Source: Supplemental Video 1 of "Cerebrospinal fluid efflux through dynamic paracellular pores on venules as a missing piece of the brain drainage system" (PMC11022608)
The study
The authors inject tracers into the brain or CSF of anaesthetised mice, follow where they go by live fluorescence imaging through a closed cranial window, and compare healthy mice, zinc-treated mice and an Alzheimer's disease model.

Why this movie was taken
It is part of the basic real-time description of how CSF tracer moves in the cortex around blood vessels. FD4 (fluorescein-dextran, 4 kDa; green) was infused into the cisterna magna to label CSF and interstitial fluid. Only the green channel is shown, in a single panel; no blood dye is visible. The view is probably CCD imaging within about 100 µm below the brain surface, of a field chosen to include a venule. The mouse is probably a healthy wild-type C57BL/6, but the caption does not say so. White arrows and a text label are added in part of the movie. Scale bar 100 µm. Frame interval and time after injection are not given.

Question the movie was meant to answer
Where is the CSF tracer relative to the vessels, and does its distribution or movement change over time?

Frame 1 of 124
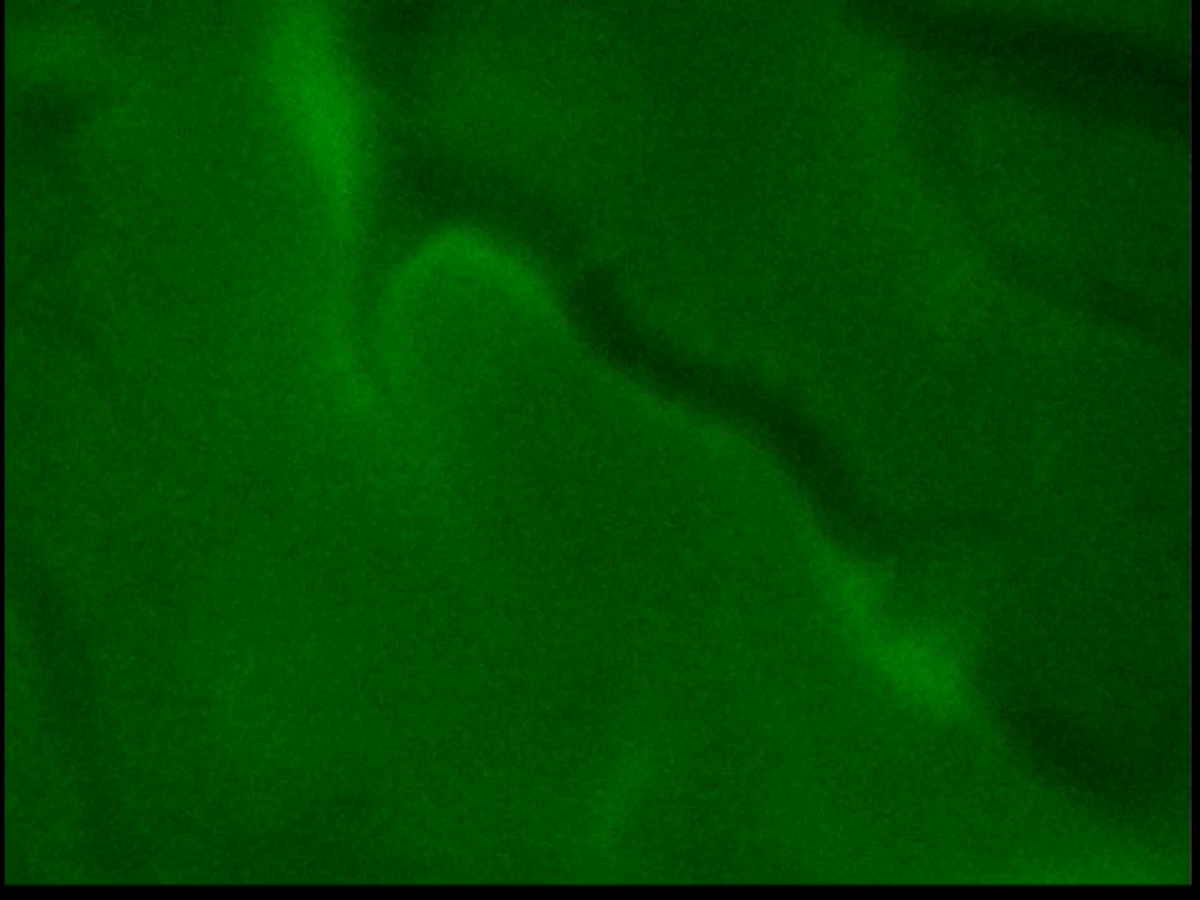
The cortical surface is bathed in cerebrospinal fluid (CSF), which fills the subarachnoid space and continues along vessels in perivascular spaces, between the vessel wall and the pia and astrocyte endfeet. In other work, CSF enters the cortex mainly along arteries, driven at least partly by their pulsation, and mixes with interstitial fluid; how much leaves along veins is debated. FD4 infused into the cisterna magna reports where this fluid goes, and at 4 kDa it is small enough to slip between endfeet and spread through the extracellular space. The movie asks whether tracer around a venule stays put or moves.

FD4 has already reached this cortex. It gives a diffuse signal across the tissue, probably interstitial tracer plus out-of-focus CSF. The winding vessel crossing the field stays dark, because its blood holds little tracer and haemoglobin absorbs light. Tracer is concentrated along one flank of this vessel, as a thin rim that arches at one end and widens into a patch further along, and in a tapering band nearby. This uneven, one-sided pattern suggests fluid pockets beside the vessel rather than a uniform sleeve. The dark vessel may be the venule, but without a blood dye its type is unproven, and one frame cannot show flow direction.

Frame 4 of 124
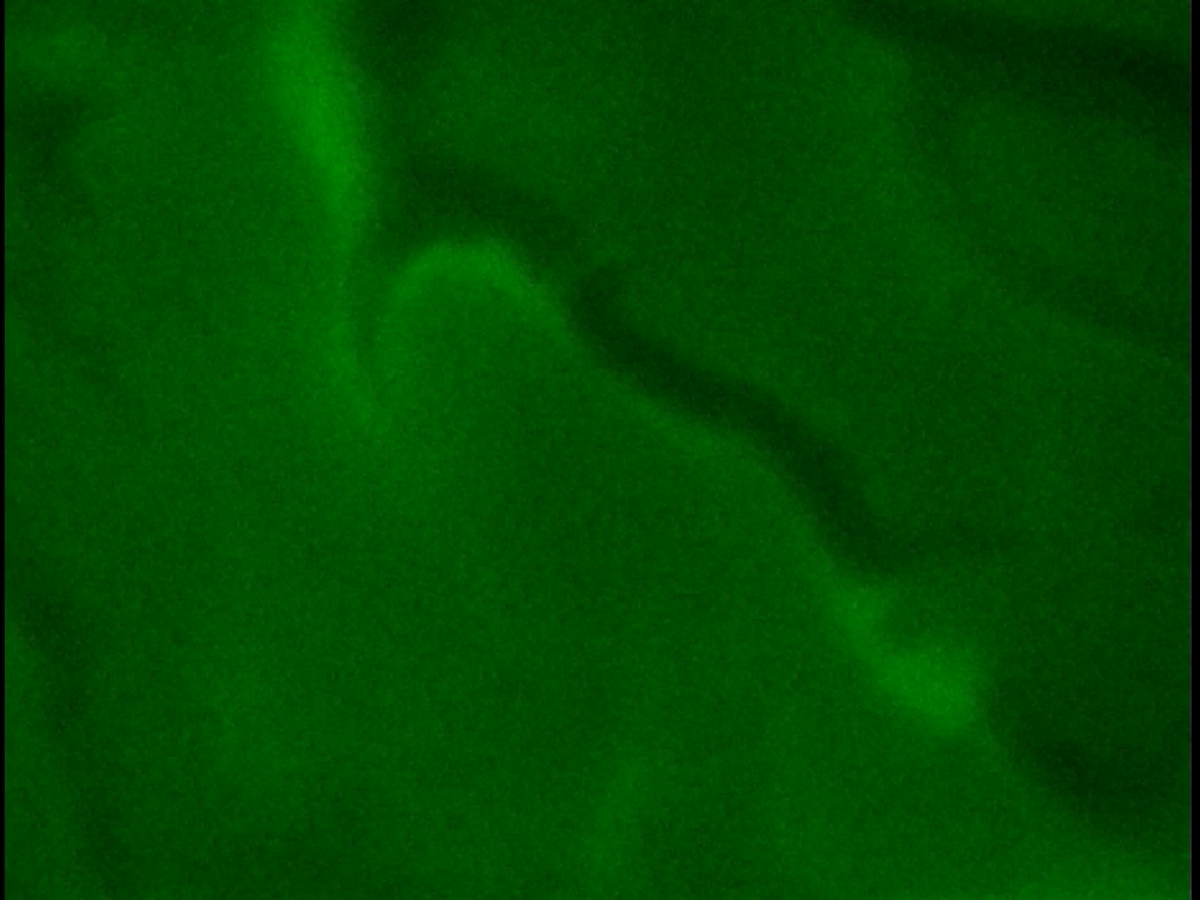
The CSF tracer keeps the same arrangement: FD4 still lines one flank of the dark vessel as the arched rim and the wider patch, and the nearby band stays in place. The whole field, distant vessels included, moves together by a few micrometres, and a blank strip along the edge of the first image disappears. This is frame alignment or brain movement rather than fluid travelling along the wall.

The patch covers about a tenth more area and is more clearly divided into two lobes, while the arch does not strengthen with it. A local fluid pocket changing shape could do this, but one small step is weak evidence. The vessel lumen remains dark, giving no sign that tracer has entered the blood in amounts visible here. From this single change no net flow in either direction can be read.

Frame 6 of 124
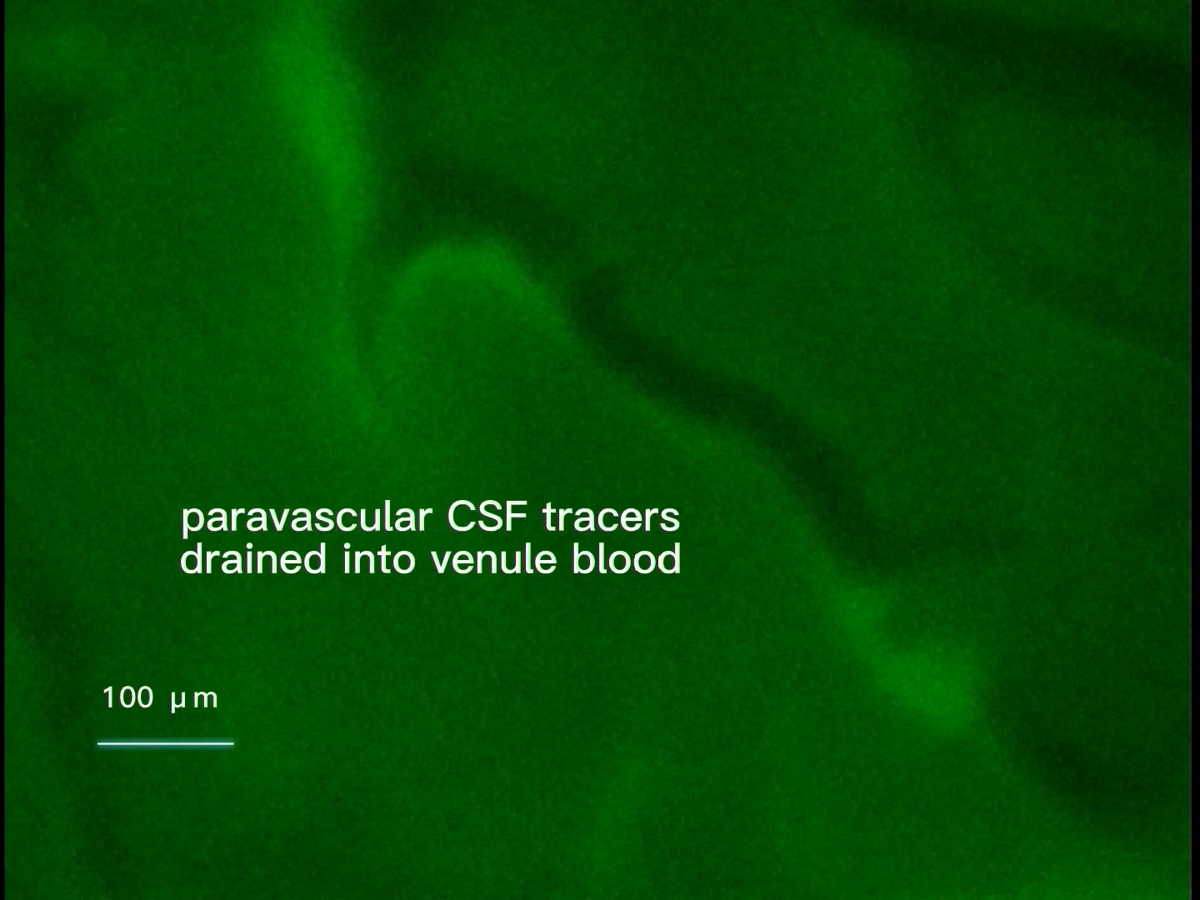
These frames repeat the exposure shown at frame 4, so the CSF tracer has had no chance to move: FD4 still fills the rim and the two-lobed patch beside the vessel, and the lumen stays dark. Whether the patch goes on growing cannot be judged yet.

The authors' label now identifies the vessel as a venule and says that paravascular tracer drains into its blood. By the scale bar, the dark segment is roughly 40 µm wide, which fits a venule but does not exclude an arteriole. Nor does the tracer settle it: in a two-photon study with a larger dextran, all pial arteries but only 16 of 26 pial veins had a labelled perivascular space (PMC11291892). Drainage would require FD4 to cross the vessel wall, through or between endothelial cells, an exit route not shown here. Flowing blood would quickly dilute and carry off any tracer that entered, so a dark lumen does not rule out slow entry. Stronger support would be a tracer stream inside the lumen running downstream from the patch, but which side is downstream is unknown. So far, the movie shows only tracer lying next to the vessel.

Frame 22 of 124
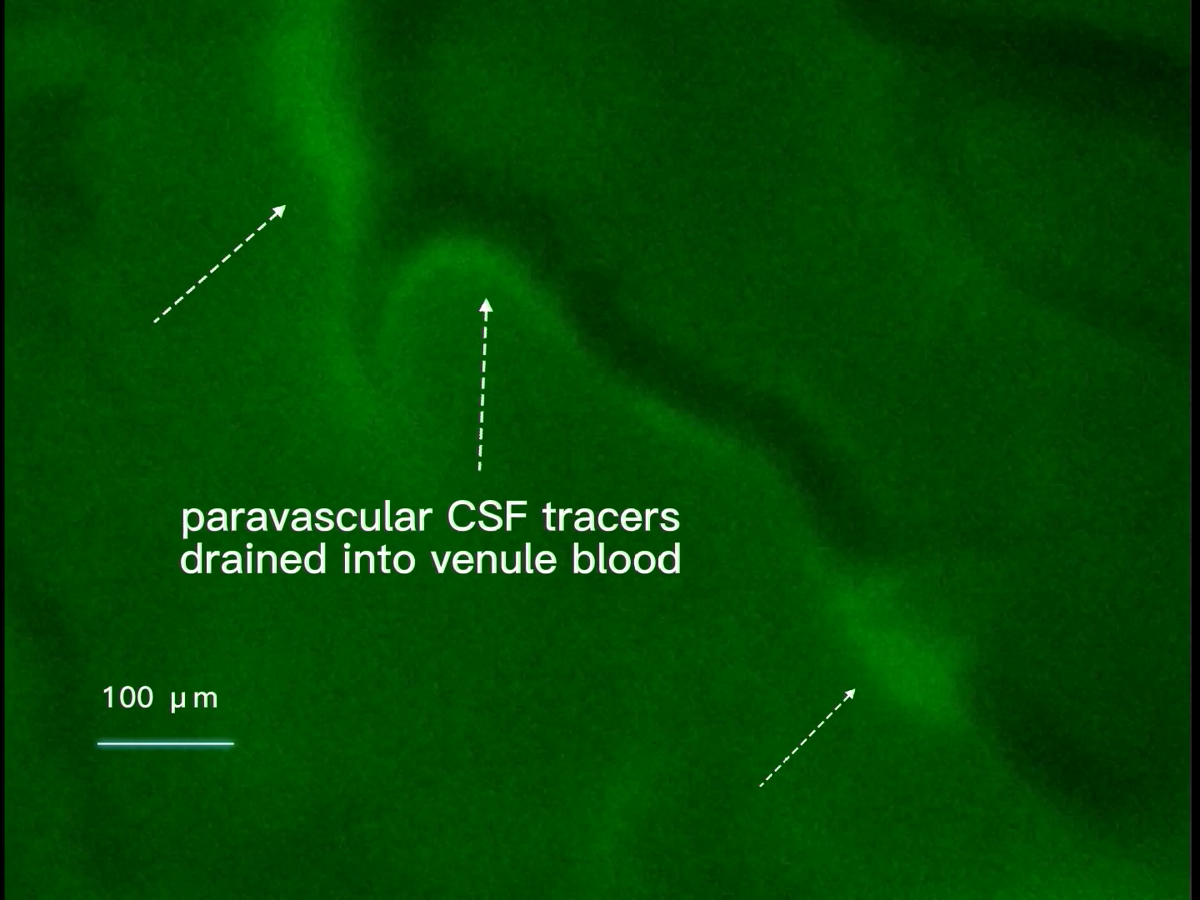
FD4 stays in place along the rim and the nearby band, but the signal at the patch is less stable. Each exposure is held for three or four movie frames, and across the five new ones the dark notch between the two lobes fills in, partly returns, then fills again. The patch's edge toward the lumen spreads, and its brightest part draws back from the distal dark segment toward the arch. The edge facing the tissue stays within about 2–3 µm and distant vessels stay still, so a focus change or brain movement explains this poorly.

I should correct the earlier placement of the patch simply beside the vessel: it lies across the vessel's apparent path, with dark segments on both sides. FD4 there may be in a perivascular pocket overlying the vessel, or inside the lumen, where tracer-bearing and tracer-poor blood could form shifting streams. The second reading would fit the authors' drainage claim. No tracer stream continues into the distal dark segment, but this counts against entry only if that segment is downstream, and flow direction is still unknown. The new arrows mark the band, arch and patch as the proposed drainage sites; only the patch shows suggestive change.

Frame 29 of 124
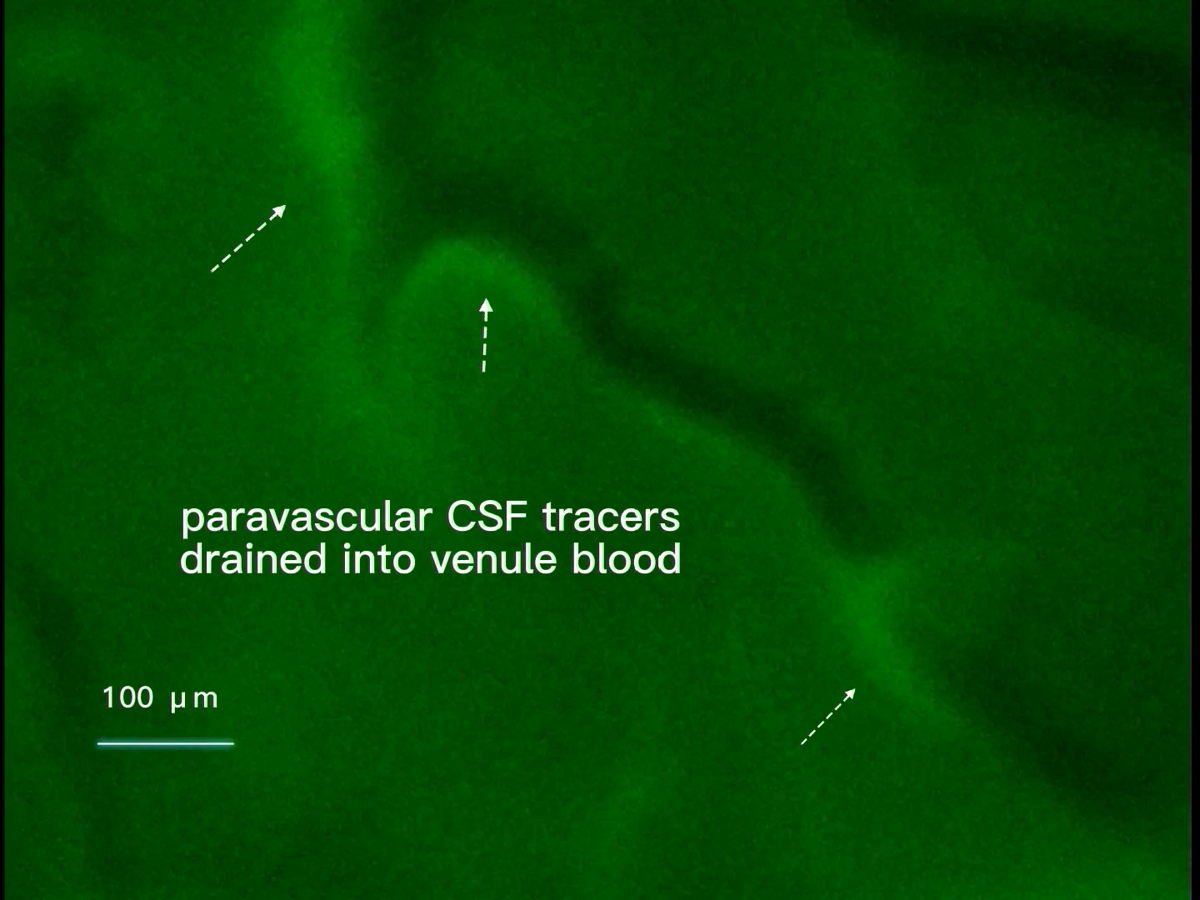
The tracer at the patch is displaced abruptly, the clearest event so far. FD4 first fills the patch more evenly, and its two lobes merge into one elongated body. Then, from one exposure to the next, a dark tongue reaches back from the distal segment over much of that body's width. The remaining tracer forms a narrow curved strip, fullest at its arch-side end, on the same flank as the rim, which suggests that some of it is paravascular.

The strip's tissue-side edge stays put to within a few micrometres, and the surrounding vessels neither shift nor blur, so brain movement or refocusing is unlikely to be the main cause. Tracer-poor blood could have pushed aside a tracer-bearing stream inside the lumen, as the authors' drainage claim might predict. Alternatively, the venule wall could have moved into a soft tracer pocket lying over it and pushed the fluid along the wall or out of the focal plane. The real time between exposures is unknown, so the speed is too. No stream appears in the distal dark segment, but that segment may be upstream, so entry into blood is neither shown nor excluded.

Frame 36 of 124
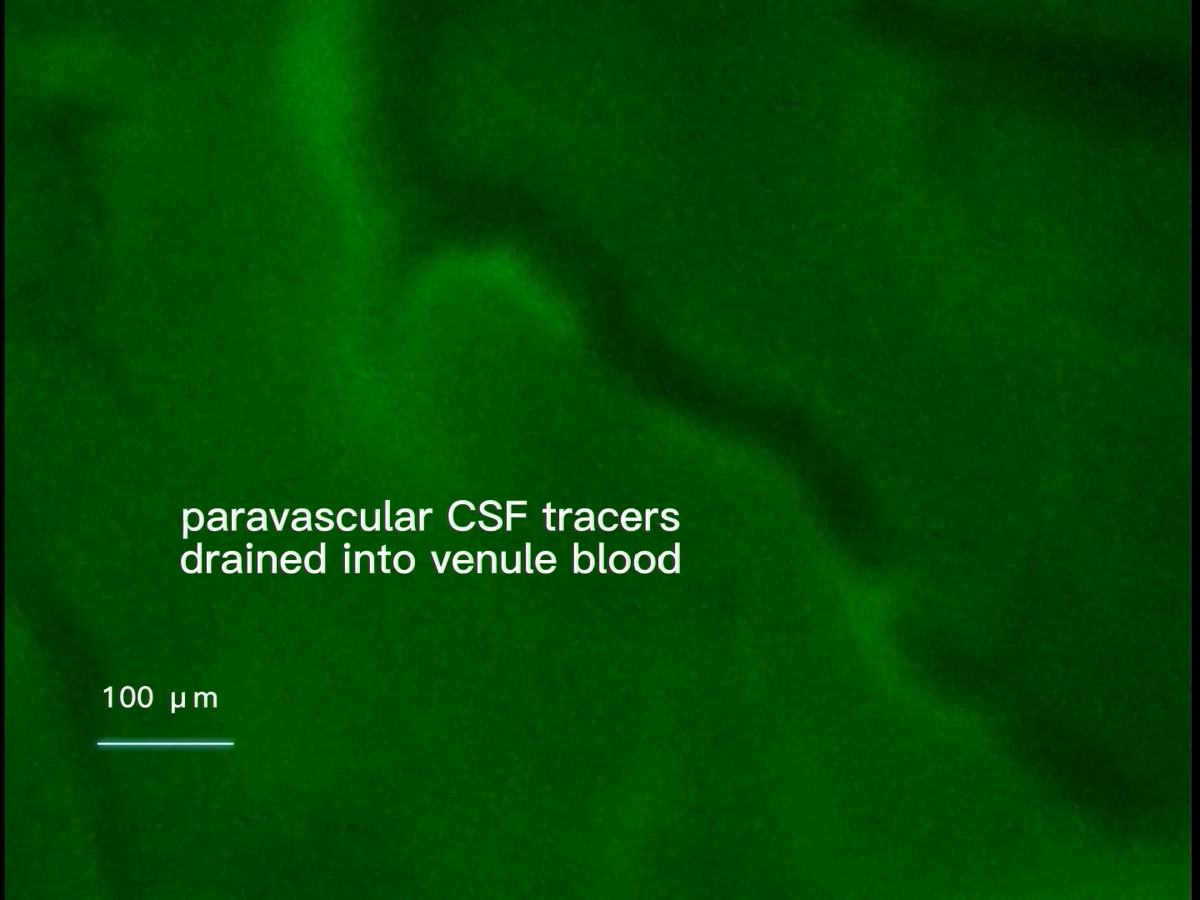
The tracer at the patch keeps shrinking over two exposures, as the dark tongue from the distal segment extends further toward the junction. The remaining strip narrows and dims, keeping only a small spur toward the lumen, and its bright area falls by about two fifths. The strip curves along the same flank as the rim, which favours a paravascular position for this remaining tracer.

The arch is reshaped rather than filled: its crest first peaks, then its vessel-side shoulder bulges, while its bright area does not grow. The loss at the patch is local, which argues against bleaching, but no equal gain appears elsewhere, so where this FD4 goes is not visible. It could have left in blood, moved out of the focal plane, or been squeezed thinly along the wall. Tissue and distant vessels stay still, which makes whole-field tilt an unlikely explanation. The adjoining lumen stays dark, so the loss at the patch alone does not demonstrate drainage into blood.

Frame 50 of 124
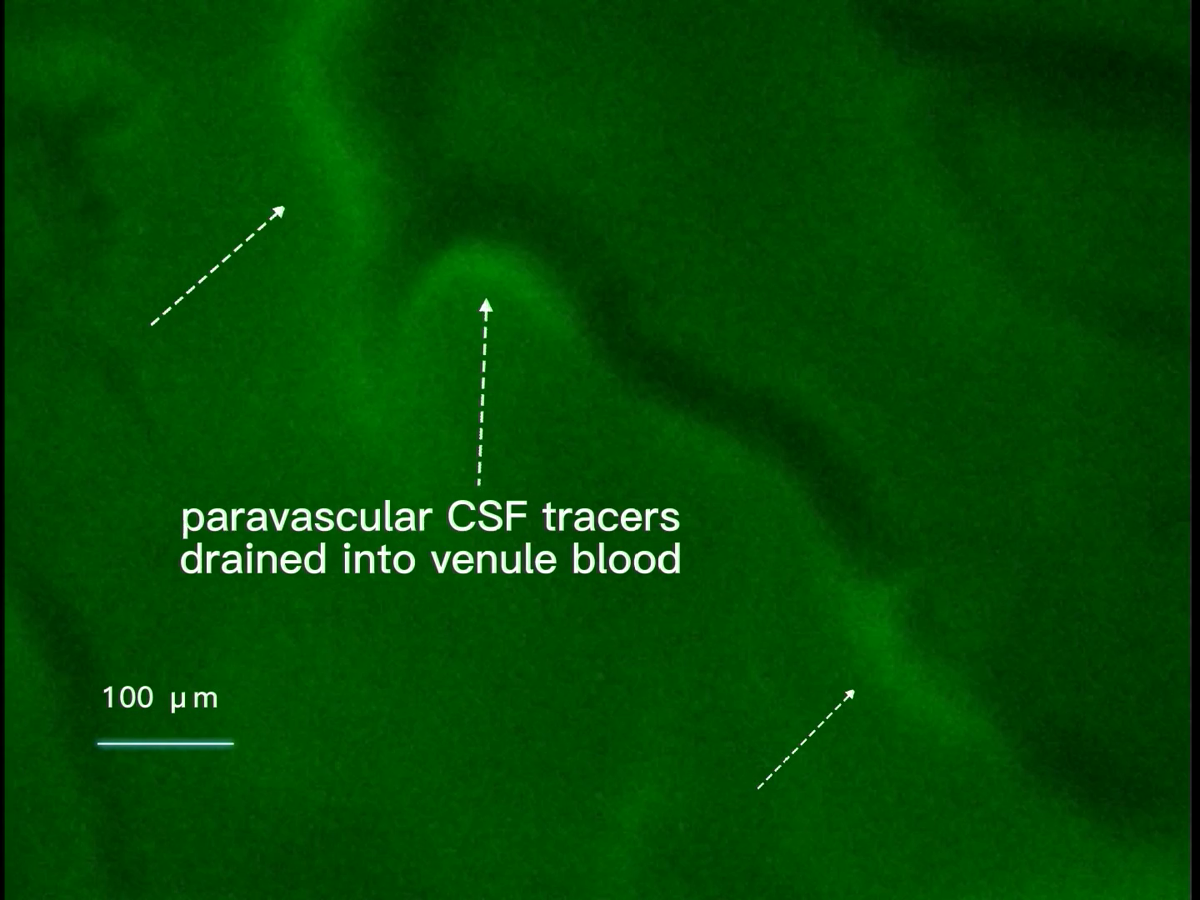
The tracer at the patch re-expands step by step: FD4 first extends distally along the venule's flank, then the thin strip broadens into a smoother, still dim wedge. Its bright area grows by about two thirds, which weakens the idea that the earlier loss was tracer permanently drained into blood. A compressible paravascular pocket or a tracer-bearing stream that widens again would both fit.

The boundary between tracer and dark lumen also begins to shift along the vessel. A dent in the band's lumen side creeps away from the arch by roughly 10 µm per exposure, so the band looks more bent. The bulge on the arch's shoulder moves a similar distance per exposure the other way, toward the patch, and leaves the arch more even. The band, earlier called merely nearby, now appears to border the same vessel and to lie on the same flank as the arch and patch. Distant vessels hold still, so this is local to the tracer-lined vessel. No FD4 stream enters the distal dark segment, and the lengthening arrows are annotation, so they do not show flow.

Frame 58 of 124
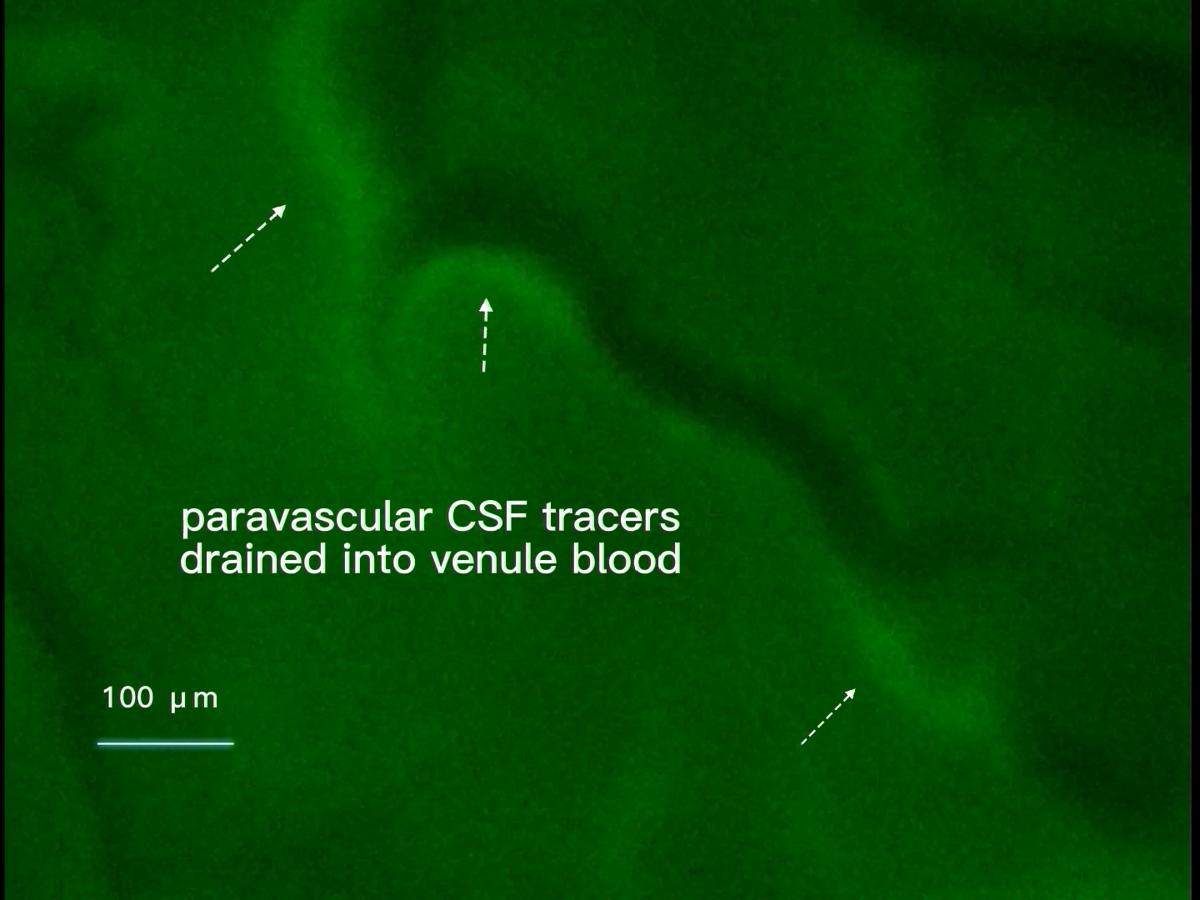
FD4 at the patch holds nearly steady for one exposure, then is displaced distally along the venule in the next. The spur toward the lumen disappears, dark lumen takes its place, and the tracer reappears as a curved pocket whose far end bulges toward the vessel. The patch's tissue-side edge again stays put, so it is the boundary with the lumen that moves, either through local wall movement over a soft paravascular space or through shifting streams of blood.

A dark side branch also becomes clear opposite the patch, so the patch probably lies near a vessel junction, where changing inflow could widen the lumen or shift blood streams. The dark vessel between arch and patch might therefore be only one of two limbs meeting here, which I had not considered.

The bulge on the arch's shoulder swells at the same time and reaches onto the rim toward the patch, which brightens there. The tissue around these sites does not shift with them, so refocusing or general motion is a poor explanation. FD4 has moved but has not clearly left, and no stream enters the distal dark segment.

